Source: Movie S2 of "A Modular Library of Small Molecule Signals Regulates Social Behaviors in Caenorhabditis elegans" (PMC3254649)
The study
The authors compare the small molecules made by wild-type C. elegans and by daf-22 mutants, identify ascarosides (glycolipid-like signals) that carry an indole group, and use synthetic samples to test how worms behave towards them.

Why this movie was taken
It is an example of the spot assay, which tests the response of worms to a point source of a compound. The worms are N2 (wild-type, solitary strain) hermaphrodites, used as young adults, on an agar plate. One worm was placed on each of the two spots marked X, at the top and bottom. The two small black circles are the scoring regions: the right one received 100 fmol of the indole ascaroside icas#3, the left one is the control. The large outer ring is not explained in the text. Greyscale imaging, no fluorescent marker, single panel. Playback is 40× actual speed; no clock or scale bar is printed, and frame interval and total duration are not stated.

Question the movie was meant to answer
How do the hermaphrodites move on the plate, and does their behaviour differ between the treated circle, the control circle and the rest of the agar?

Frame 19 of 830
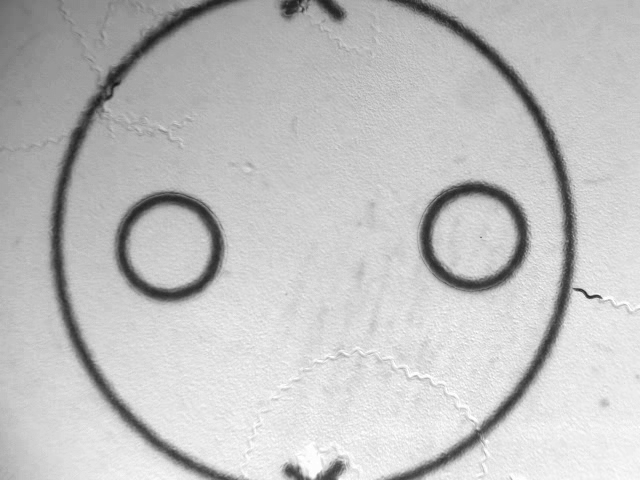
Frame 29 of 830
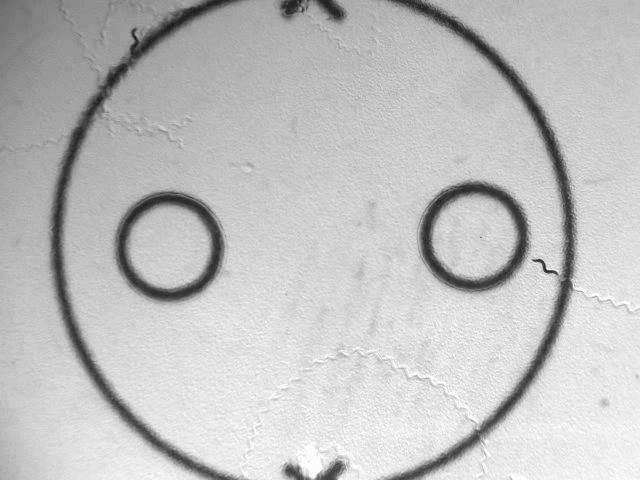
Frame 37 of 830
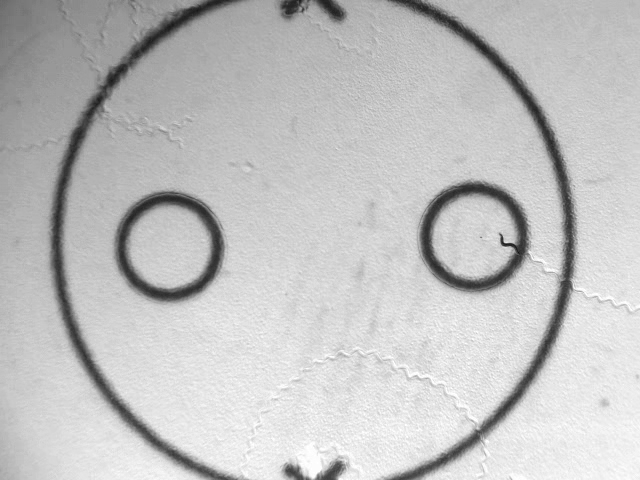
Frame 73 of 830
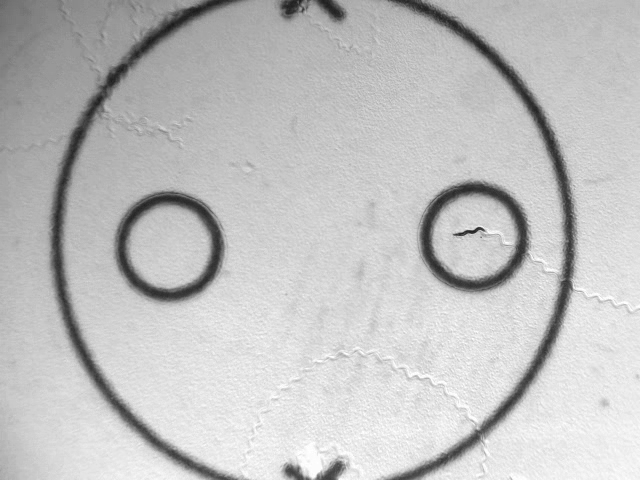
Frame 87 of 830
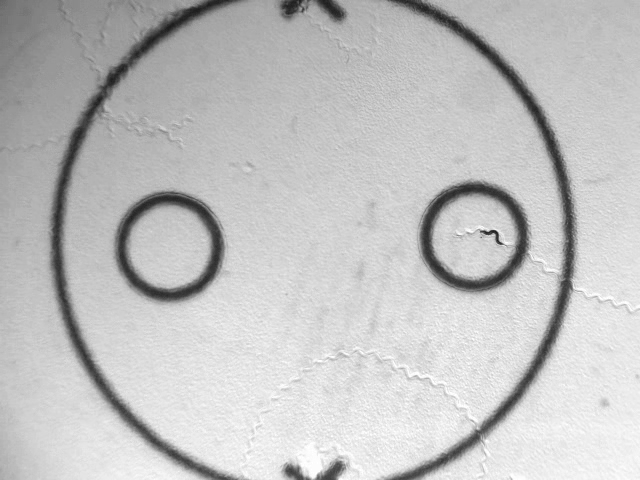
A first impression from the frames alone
Travel collapses only after entry, with no graded slowing on approach. Seen: the worm crosses the large ring and enters the treated circle at an even pace, about 0.15 body length per frame. It loses this run only once its body is well inside, then creeps past the centre and is almost unmoved between frames 71 and 73. Inference: the compound may act as a local, threshold-like switch from roaming to low-speed dwelling instead of guiding the worm along a long gradient. Delayed processing or spontaneous slowing could look the same. Retention after chance entry would be enough to accumulate worms without long-range steering.

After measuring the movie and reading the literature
Worm stops travelling only after entering pheromone spot
One worm kept its full pace right up to a pheromone spot and then lost most of its travel once its head was inside; worms in related movies also stayed in treated spots, though by backing up as much as by slowing.

What cannot be decided comes first. The movies hold no concentration measurement and only two followed control crossings, so a switch, a steep chemical edge and a sensory delay cannot be told apart.

The first reader saw this worm correctly. It enters from the right at about 4.65 px/frame, 0.14 body length per frame, and keeps its pace over the large ring and the rim of the icas#3 circle. Speed does not fall with nearness (12 intervals, Spearman -0.33, p=0.30). The change point is frame 41, head about 10 px from the centre; net speed is then 0.84 px/frame to frame 73. Drift and repeated frames do not explain it.

Two details change the picture. There is a small backward step at 41-43, and the near-standstill at 71-73 precedes a quick reversal at 4.9 px/frame. Net travel collapses; the ability to move fast does not. Later the worm settles on the rim.

Across Movies S1-S3, net speed fell by half or more in 4 of 5 penetrating treated entries, against 4 of 17 windows away from circles. Five of five stayed at least about 42 frames; two of two control crossings took about 8 and 24. Much speaks against a simple story. Path speed dropped below 1.5 px/frame in only 1 of 5 entries, this one. One of the two control worms also slowed, to 0.49 px/frame net, just after leaving its circle. Two of five treated visits slowed before entry. One worm skirted the treated rim without stopping.

The best explanation is that worms are held after entry by pausing, slowing and backing. Most of this is the authors' own result: more time in zone A, lower velocity and more reversals, longer stops, and dependence on ASK and AIA. Captions of Movies S1 and S3 already report more reversals in the treated circle. What I did not find is speed aligned to entry or distance. The authors also note that velocity is not significantly reduced at 1-10 pM.

The 'threshold-like switch' is untested. A small drop has a steep edge, and about 8 frames pass between the head meeting the ink and the slowing. The nearest later paper uses the name spot retention assay and finds a minority of visits attractive, in line with mixed visits here. The observation is real in one worm and largely expected.

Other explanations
1. Steep chemical edge with an ordinary graded response (0.5, compatible with the main explanation). For: a small drop, inferred about 1 uL; the rim-skirting visit passed. Against: nothing here. Not separable.
2. Sensory or processing delay, not head position (0.3, compatible). For: about 8 frames between the head reaching the ink and the drop (about 11 s if playback is 30 fps, inferred); AIA calcium rises seconds after icas#3 onset (Fig 5D). Position and time are confounded in one visit.
3. Spontaneous slowing (0.2, raised). For: 4 of 17 windows away from circles lose half their net speed, and 1 of 17 also drops below 1.5 px/frame path; the S3 worm slowed just after leaving its control circle. Overlapping-window count: 4 of 196, one event. Against: 4 of 5 treated, and long stays.
4. Ink edge or solvent (0.1). For: the main worm rests on the rim; the S3 control slowing began on leaving the rim. Against: 2 of 2 control circles crossed without stopping inside.
5. Graded slowing from outside (0.15). For: 2 of 5 treated visits slower in the last 14 frames. Against: 3 of 5 faster, including this worm; a control approach also varies.
6. Tracking artefact (0.02): images in a check rule it out.

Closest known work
Nearest: PMC3254649 (source, opened): same animal, compound and movie; retention in zone A, slower forward movement, longer stops, more reversals. Differs: locomotion measured on uniform plates, not aligned to spot entry. Left as new: only the entry-aligned time course (full pace to the rim, drop about 8 frames later), in 1 clear case.
PMC8408276 (opened): ascr#8 and males; names the assay 'Spot Retention Assay', scores each visit, finds 30-45% of visits attractive. Same: retention per visit, mixed outcomes. Differs: other ascaroside and sex; no speed-at-entry plot in passages read.
PMC6719183 (review, opened) and PMC5986272 (opened): icas#3 as aggregation signal; no entry kinetics in passages read.
PMC3254651 (synopsis, opened): no kinetics.
PMC7050945: title and opening only.

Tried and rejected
- Steady slowing on approach: rejected for this worm only; 2 of 5 treated visits do slow.
- A complete halt at frame 73: rejected; fast reversal follows.
- Spliced, repeated or drifting frames: not found.
- Collapse of path speed as a general entry response: rejected, 1 of 5.
- Clean treated/control separation on post-entry speed: failed, 1 of 2 controls also slowed after leaving. Stay time separates them, with 2 controls only.
- Switch versus steep edge versus delay: cannot be run here.

